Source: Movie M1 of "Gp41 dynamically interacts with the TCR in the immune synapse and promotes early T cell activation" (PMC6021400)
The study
The authors use multi-colour single molecule localization microscopy, with about 20-30 nm resolution, to study how the HIV-1 envelope subunit gp41 is organised relative to the TCR at the plasma membrane of Jurkat E6.1 CD4+ T cells.

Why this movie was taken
It is live two-colour PALM in TIRF mode of a cell approaching and spreading on a TCR-stimulating, anti-CD3-coated coverslip. The cell expresses TCRζ-Dronpa (green) and PAmCherry-tagged gp41 (red) from the JRFL isolate, lacking most of its ectodomain. Dots are detected molecules; yellow pixels are red-green overlap. Camera rate was 13.1 fps; images in the related figure each pool 100 camera frames (7.6 s), and the text gives a time resolution of 3.8 s. The movie interval is not stated and no clock is printed. The scale bar is unlabelled (2 µm in the related figure, not confirmed here). This appears to be the version without Kalman filtering; Movie M2 appears to be the filtered one.

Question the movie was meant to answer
Where do TCRζ and gp41 appear in the cell footprint during contact and spreading, and how are their positions related over time?

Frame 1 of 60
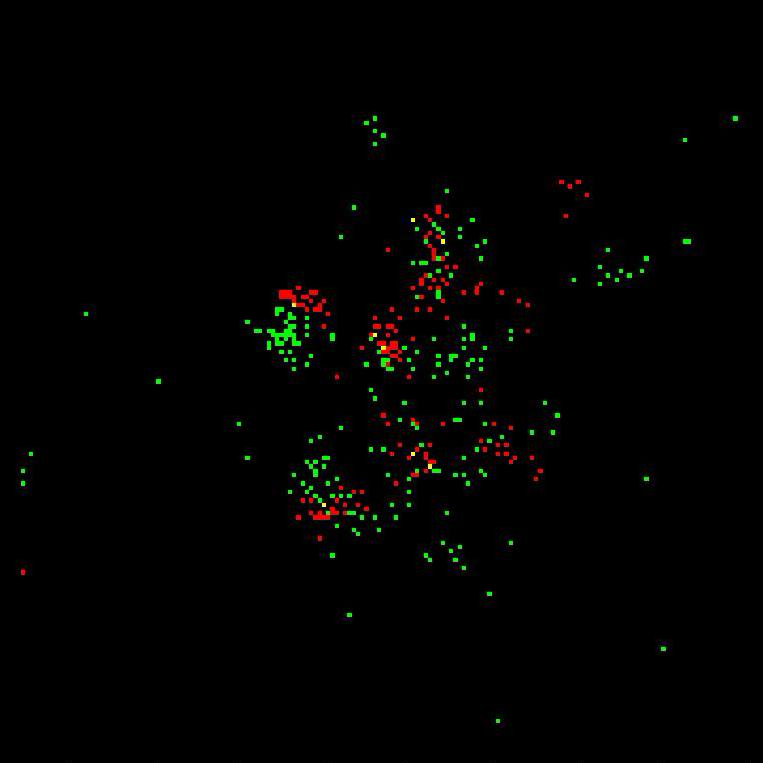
A Jurkat CD4+ T cell is settling onto anti-CD3-coated glass, which stands in for an antigen-presenting surface. The antibody binds the CD3 chains of the TCR complex. In T cells generally, this engagement leads Lck to phosphorylate the ζ-chain ITAMs, which recruit ZAP-70 and drive the actin growth that flattens and spreads the cell. TCRζ-Dronpa reports the receptor. PAmCherry reports a gp41 lacking most of its ectodomain, so any association with the TCR would have to rely mainly on its remaining membrane-spanning and cytoplasmic parts, or on shared membrane domains; a peptide of the gp41 membrane-spanning segment does colocalize with CD3 on activated T cells [PMC2932719]. The experiment asks whether the two proteins arrive at the contact together and how they are arranged as it grows.

The cell now appears to touch the glass at several separate sites: both proteins are densest in a handful of loose patches. gp41 is the more clustered, whereas about four in ten TCRζ detections lie scattered between or around patches. The patches are probably tips of microvilli or membrane folds, since the first contacts of such cells on anti-CD3 glass have been identified with microvillus tips [PMC5821895], although TIRF with sparse single-molecule detection could also make a continuous contact look patchy. TCRζ and gp41 share most patches but overlap at few pixels. In the densest TCRζ patch, gp41 lies in a cap along one side, so the proteins are neighbours rather than fully mixed. Isolated TCRζ detections far outside are probably background.

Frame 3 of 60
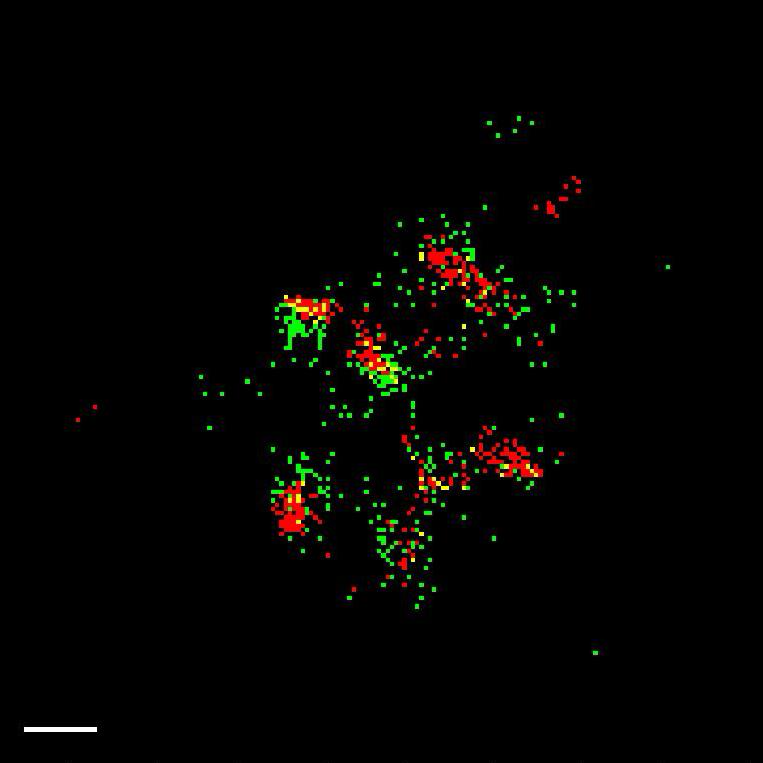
The T cell is holding on at a few discrete contacts and has not yet spread: the outer reach of the footprint barely changes while the contacts stay at roughly the sites seen before. At first only gp41 condenses into them, its detections packing more closely although their total hardly rises, while TCRζ stays as loosely scattered as before. The doubling of both proteins that follows reports no recruitment, because the last image contains almost every detection of the one before it plus a similar number of new ones, so more camera frames have been pooled. Anti-CD3 may be trapping TCRs at these sites, but these frames do not show it.

gp41 still caps one side of the densest TCRζ patch, and overlap lies mainly along their border. The central contact is also two-sided, whereas a contact on the opposite side of the footprint is mostly gp41, so gp41 need not match the local amount of TCRζ. The gp41-rich side faces different ways in different contacts, which argues against a simple channel offset and suggests adjacent, partly mixed domains.

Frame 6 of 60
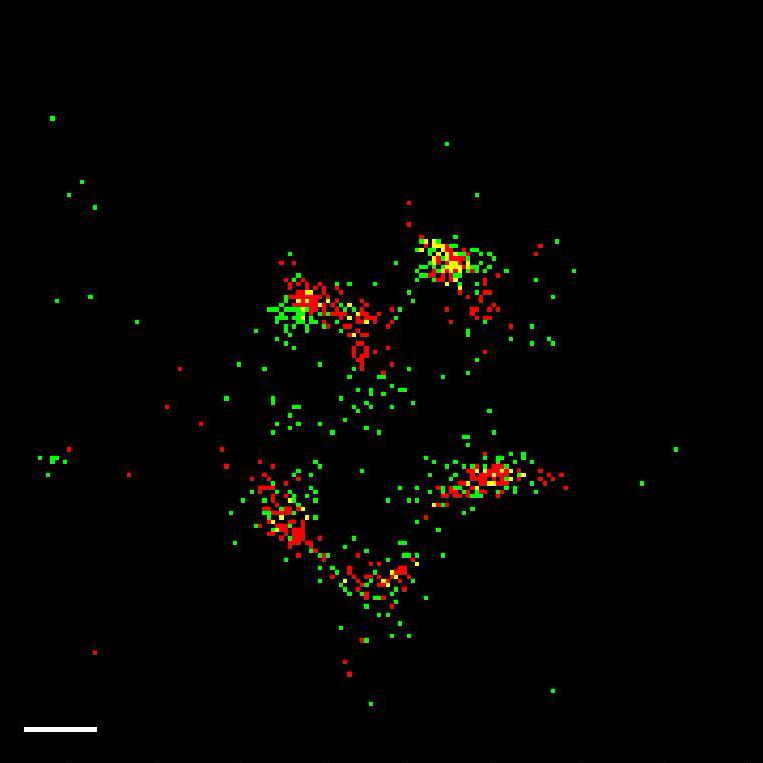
The T cell is rearranging its contacts, with the inner ones giving way to an outer ring around a sparse centre. This corrects my reading that all the sites were persistent. The central contact lost its dense TCRζ side first, then its gp41 thinned and became continuous with the neighbouring gp41 cap. Another inner contact merged with the gp41-rich one beside it, and the lowest contact shifted outward by about half a scale bar. Membrane tips are probably sliding, lifting or fusing as the cell tests the surface, perhaps with actin pushing the edge out. Scattered TCRζ still detected in the middle suggests some membrane remains near the glass, though bleaching could also thin the signal.

The pairing varies by contact. The upper contact on the far side from the cap gained TCRζ and now overlaps gp41 extensively, and the formerly gp41-rich contact has also gained TCRζ, so gp41 dominance there was temporary. The densest TCRζ patch still keeps gp41 to one side.

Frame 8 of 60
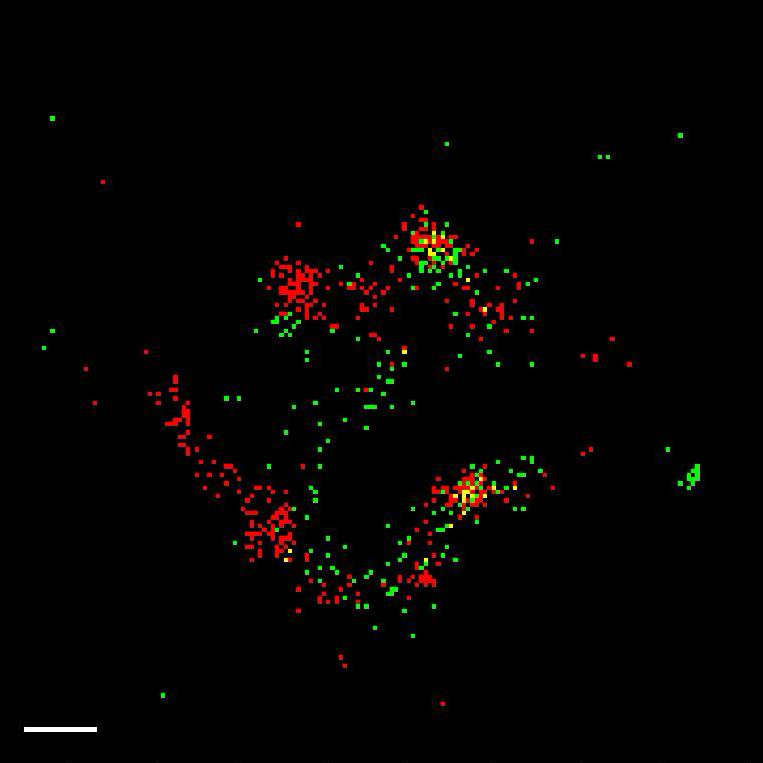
The T cell is extending part of its footprint, and on that advancing side gp41 is now further out than TCRζ. A sparse trail of gp41 has filled in to an arc about two scale bars long, running outward and along the margin from the contact at its base, with almost no TCRζ in it. The base contact has itself become nearly all gp41. This is probably a new protrusion or fold pushed down by actin.

TCRζ is thinning along this side. The once-dense patch opposite the arc has shrunk to a small remnant on its inner side, and the uppermost contact, previously well mixed, now has gp41 outside and TCRζ inside. TCRs may be held back by anti-CD3 or carried inward by actin flow, but Dronpa bleaching or sparse sampling could also deplete TCRζ. The sorting is local: the contact across the footprint still overlaps strongly, with TCRζ reaching its outer end. So the two proteins can separate within one connected footprint.

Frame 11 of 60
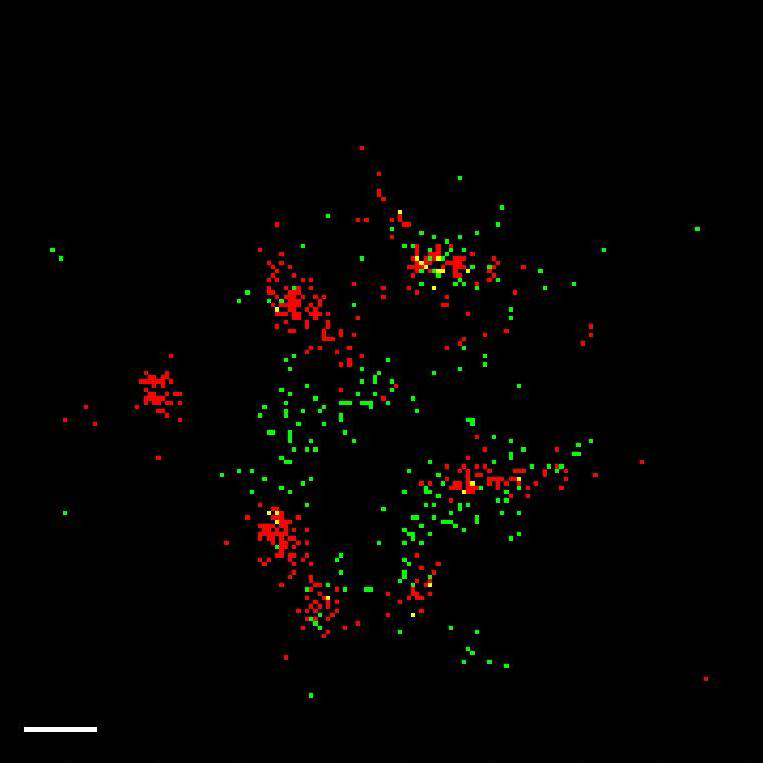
The T cell is losing its hold along the new gp41-rich extension rather than building on it. The arc first filled in and then thinned from its middle, leaving a compact gp41 patch stranded away from the base contact. The connecting membrane probably lifted out of TIRF range while its tip stayed down, so the arc was not a stable spreading edge as I suggested. Retraction or sparse sampling could also break it.

Meanwhile TCRζ has increased in the sparse zone just inside the gp41-rich contacts on this side, with little gp41 among it. That weakens bleaching as the main reason for the earlier TCRζ loss, and fits more inner membrane settling onto anti-CD3 or TCRs moving inward; these frames cannot separate the two.

Across the footprint, the strongly mixed contact has loosened. gp41 stretches outward while much of the TCRζ spreads along its inner flank, and overlap drops, although some TCRζ still reaches the outer end. The uppermost contact stays mixed, with TCRζ now on its outer side too, so its inside-outside sorting was brief.

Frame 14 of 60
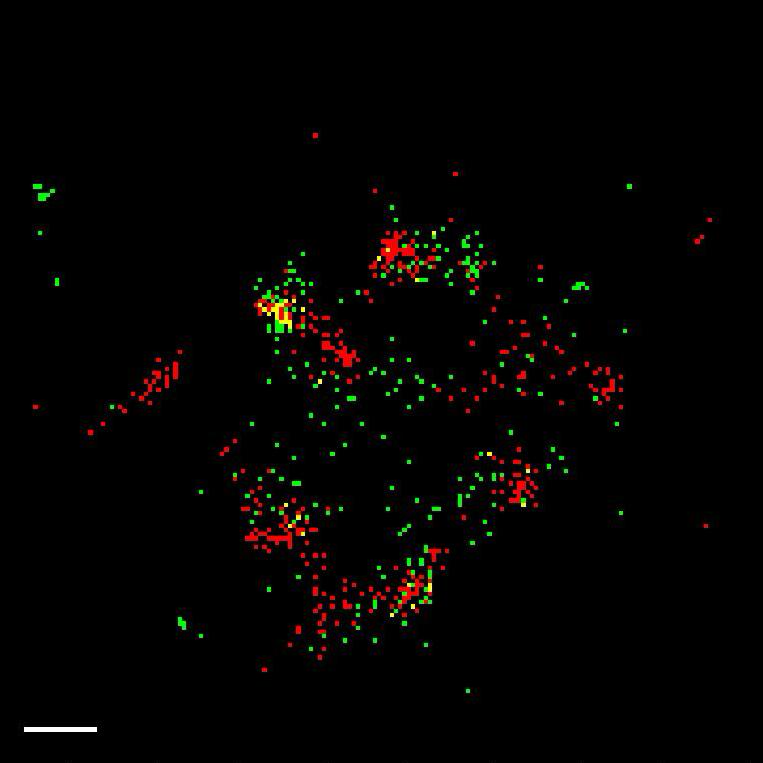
The T cell is now touching down in a new place on the side opposite the stranded patch. A loose gp41 patch appears beyond the earlier margin there and persists, with scattered gp41 behind it and little TCRζ. As in the earlier arc, gp41 is detected first at a new outer contact, probably on a protrusion or fold reaching the glass. The stranded patch meanwhile thins into a streak pointing outward, perhaps a filopodium or retraction fibre.

TCRζ can join later: the upper gp41-rich contact on the stranded patch's side first compacts, then gains TCRζ through and around its core, giving the densest overlap in the footprint. TCRζ also enters the loosening gp41-rich contact below. TCRζ between these two contacts thins, so my suggestion of inward movement looks weaker; local capture by anti-CD3 is possible, but no molecules are tracked.

Pairing remains local, because in the uppermost contact gp41 and TCRζ have pulled apart side by side, while gp41 now bridges the two lowest contacts.

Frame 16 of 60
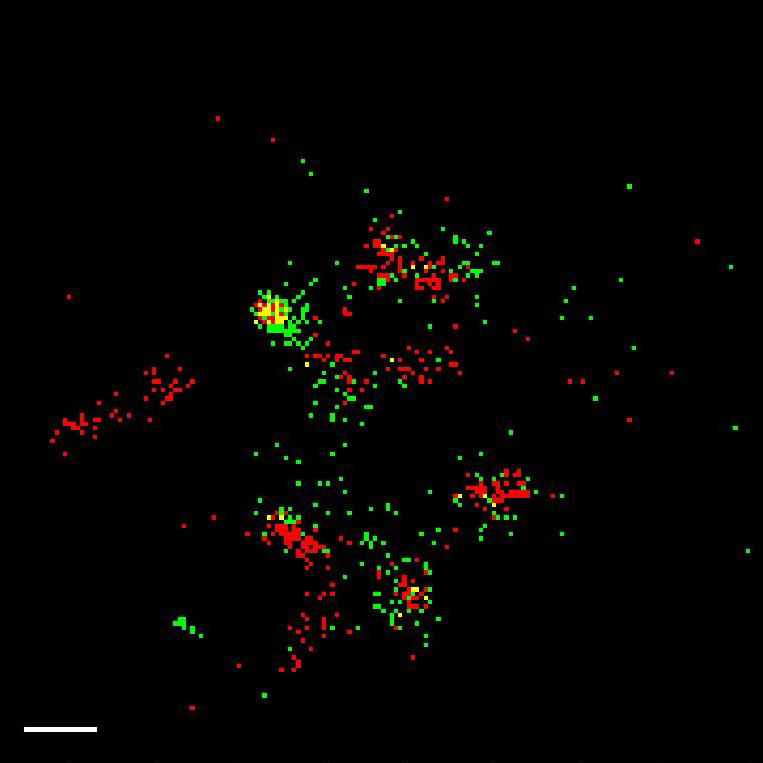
The T cell is consolidating some contacts while failing to keep others. The best-mixed contact becomes more compact and gains TCRζ: its gp41 core now overlaps heavily with TCRζ, and a TCRζ fringe spreads around it, mostly on the inner side. This fits continued TCR capture by anti-CD3 at a site that stays close to the glass, although membrane flattening there would also raise detection. The lowest contact looks similar but looser, with a small gp41 core inside scattered TCRζ, while its two neighbours stay mainly gp41 with TCRζ at their edges.

The new touchdown I called persistent has now almost vanished, so it was a brief probe, probably lifted out of TIRF range. On the opposite side, the stranded streak reaches about half a scale bar further out and gains a second gp41 patch at its far end, almost without TCRζ. That favours an extending protrusion, perhaps a filopodium, over a passive retraction fibre, and shows again that gp41 can occupy outer membrane without detectable TCRζ.

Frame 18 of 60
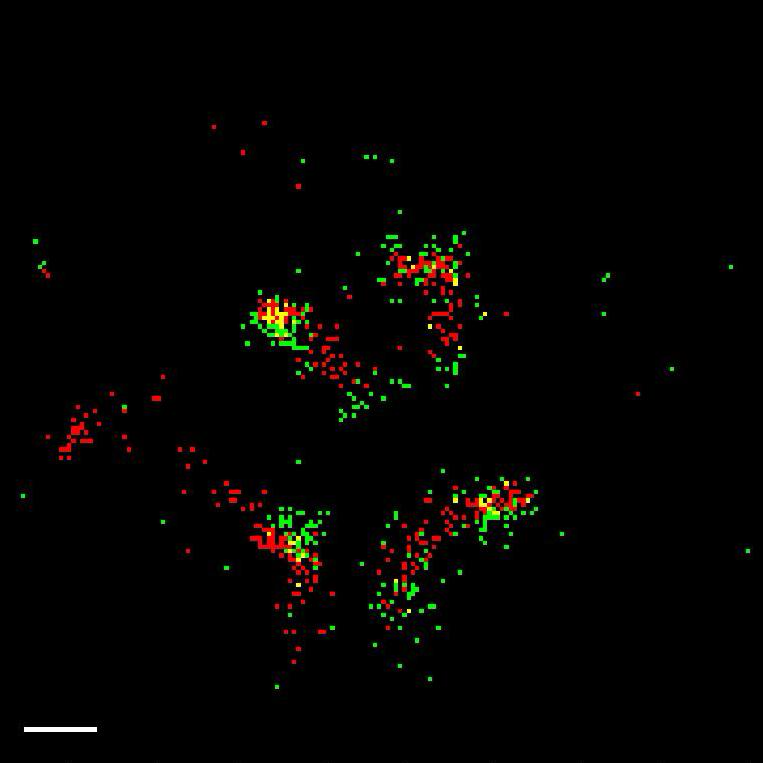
The T cell is concentrating TCRζ into the outer contacts, while the middle of the footprint empties almost completely. Two contacts that were mostly gp41 gain TCRζ: the one below the stranded streak on its inner flank, and the one across the footprint on its inner and lower sides, with overlap appearing at their borders. The scattered central TCRζ may have moved outward and been caught by anti-CD3, but central membrane lifting from the glass while the outer contacts flatten would look the same. The best-mixed contact keeps its overlapping core, so it is the steadiest pairing here.

gp41 meanwhile spreads into loose strands running from these contacts, including one linking the lowest contact to its neighbour across the footprint. These probably mark membrane folds or ridges near the glass. The protrusion loses its near patch but keeps its far gp41 tip in place, and a faint gp41 trail from the contact below now points toward it; it has stopped extending, and its shaft has probably lifted.

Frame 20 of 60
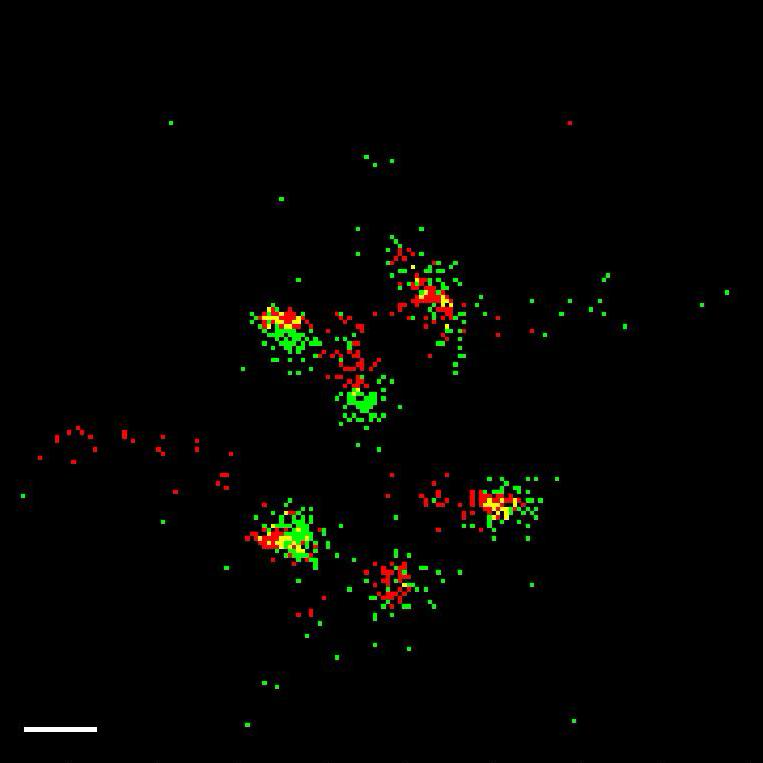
The T cell is gathering its contacts into compact sites and building a new TCRζ cluster inside the ring. At the inner end of the gp41 strand from the best-mixed contact, loose TCRζ condenses steadily into a dense patch about half a scale bar wide, while gp41 stops at its outer edge with almost no overlap. Anti-CD3 is probably capturing TCRs where membrane has newly settled, although flattening or gathering of nearby receptors would look similar. My view that the middle was simply emptying was premature, and gp41 need not lead at a new contact.

gp41 draws into tighter foci in the uppermost and lowest contacts, and the strand joining the lowest contact to its neighbour breaks. The best-mixed contact becomes two-sided, with overlap confined to its outer gp41 band and TCRζ inside, so its mixing was less steady than I suggested. The contacts on either side below keep clear overlap. The gp41 protrusion loses its dense tip and becomes a sparse line, probably a thinning or partly lifted process.

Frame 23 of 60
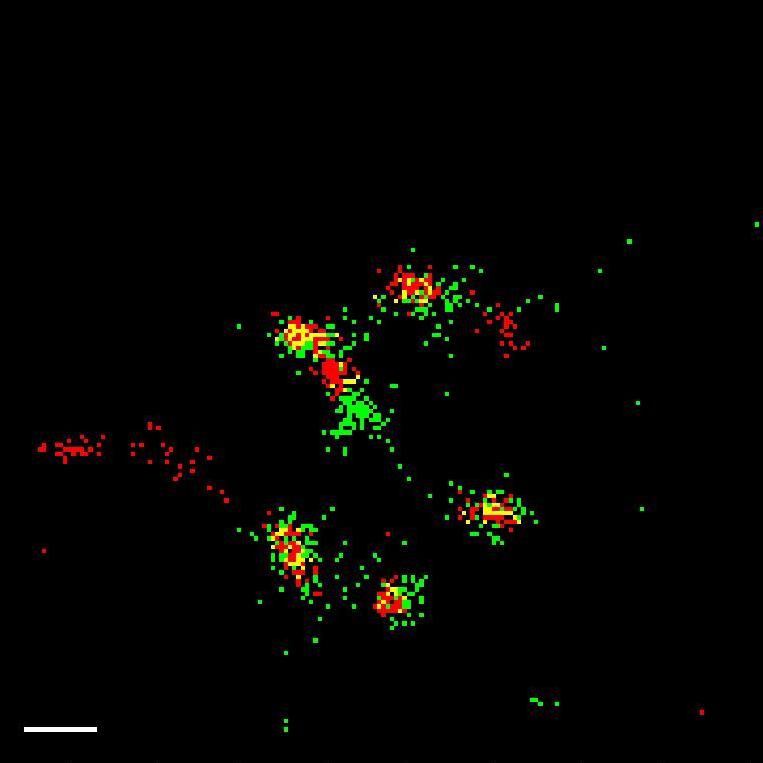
The T cell is remixing gp41 and TCRζ inside contacts that were two-sided a moment ago, so that sorting is reversible rather than held by a fixed barrier. The contact at the outer end of the gp41 strand and the one below the long protrusion both change from gp41-outside, TCRζ-inside to extensive overlap, while the latter's outer gp41 tail withdraws. Across the footprint, overlap rises by about half to near its highest so far. The lowest contact compacts and gains TCRζ on one flank. Membrane tips are probably flattening or pulling inward, letting the proteins mingle, although movement during image pooling could also create overlap.

The gp41 strand condenses into a dense patch between the mixed contact and the inner TCRζ cluster. That cluster keeps gaining TCRζ, by nearly half in the first step, and spreads to a broader patch that then holds, with overlap only at its border with gp41. Continued capture on anti-CD3 as more membrane settles would explain this growth. Mixed and separated zones thus coexist within a few micrometres at most.

The protrusion was not simply failing: after thinning further, its gp41 tip and shaft refill without TCRζ, probably as it settles back toward the glass. Another gp41-only patch appears beyond the uppermost contact.

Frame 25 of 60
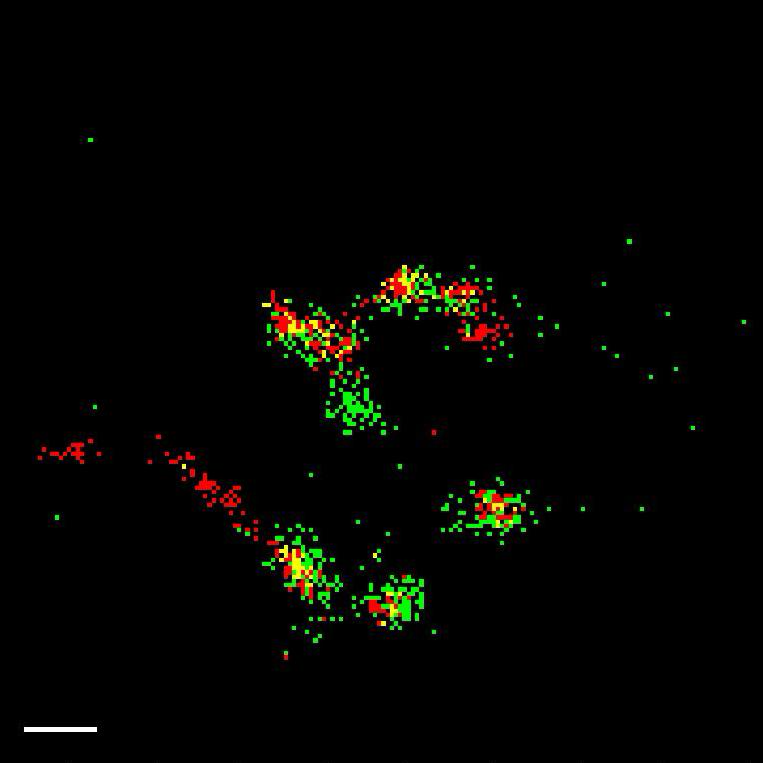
The T cell is bringing the links between its outer contacts close to the glass, and gp41 marks most of these links. Along the long protrusion, gp41 fills the inner shaft first and then reaches the contact below, while the far tip thins slightly. The once "stranded" tip was therefore probably always joined to the cell, through membrane that had lifted out of TIRF range. TCRζ stays almost absent from the shaft although that contact is rich in it, so the two proteins still separate where the membrane looks continuous.

On the far side, gp41 builds a second focus beside the uppermost contact, among TCRζ already there, and the outlying gp41 patch condenses further inward. A sparse gp41 trail now runs toward the neighbouring mixed contact, perhaps a forming fold.

The dense gp41 patch beside the inner TCRζ cluster disperses toward the mixed contact, yet the cluster, though looser, stays nearly free of gp41. Its separation therefore does not depend on that patch as a barrier. The lowest contact gains dense TCRζ on one flank and becomes more two-sided.

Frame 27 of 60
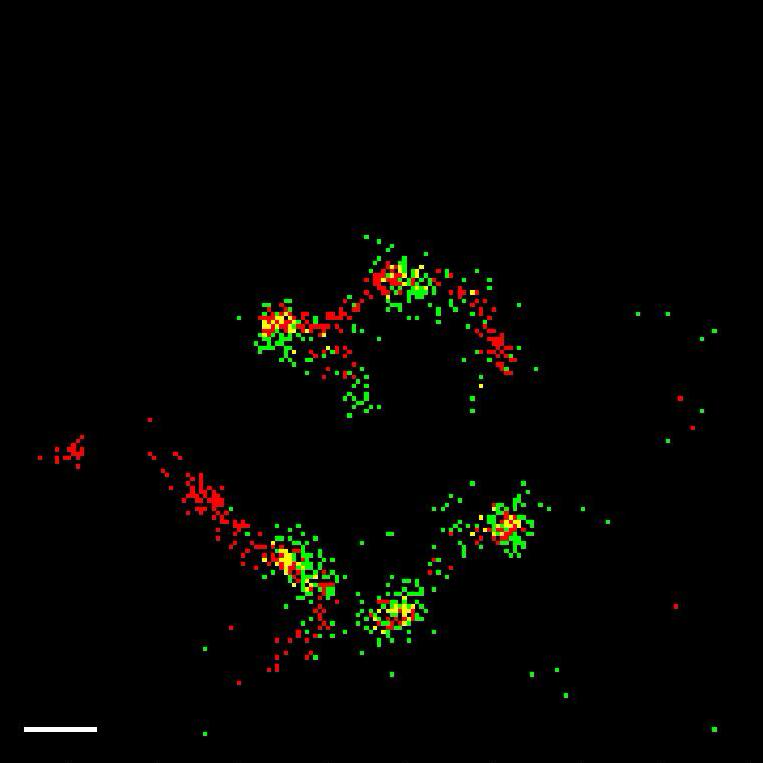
The T cell is giving up the contact inside the ring while strengthening links around it. The inner TCRζ cluster loosens and then shrinks to a small remnant, so anti-CD3 did not hold it there stably, as I had suggested it might. TCRζ persists in the outer contacts, so general bleaching is an unlikely cause. More probably this membrane lifted from the glass, although receptors may have dispersed.

The gp41 strand that led to this cluster thins too, while the sparse trail toward the uppermost contact fills into a continuous bridge, supporting a fold settling there. Beyond the uppermost contact, gp41 loses its second focus and lines up along a curved strand, while TCRζ there thins. A new gp41 trail also grows outward from the contact below the long protrusion, probably another thin process.

TCRζ remains mainly in the contacts these gp41 strands join. The lowest contact mixes again, so its two-sided state was brief, and sparse detections of both proteins now span part of the gap to its neighbour across the footprint.

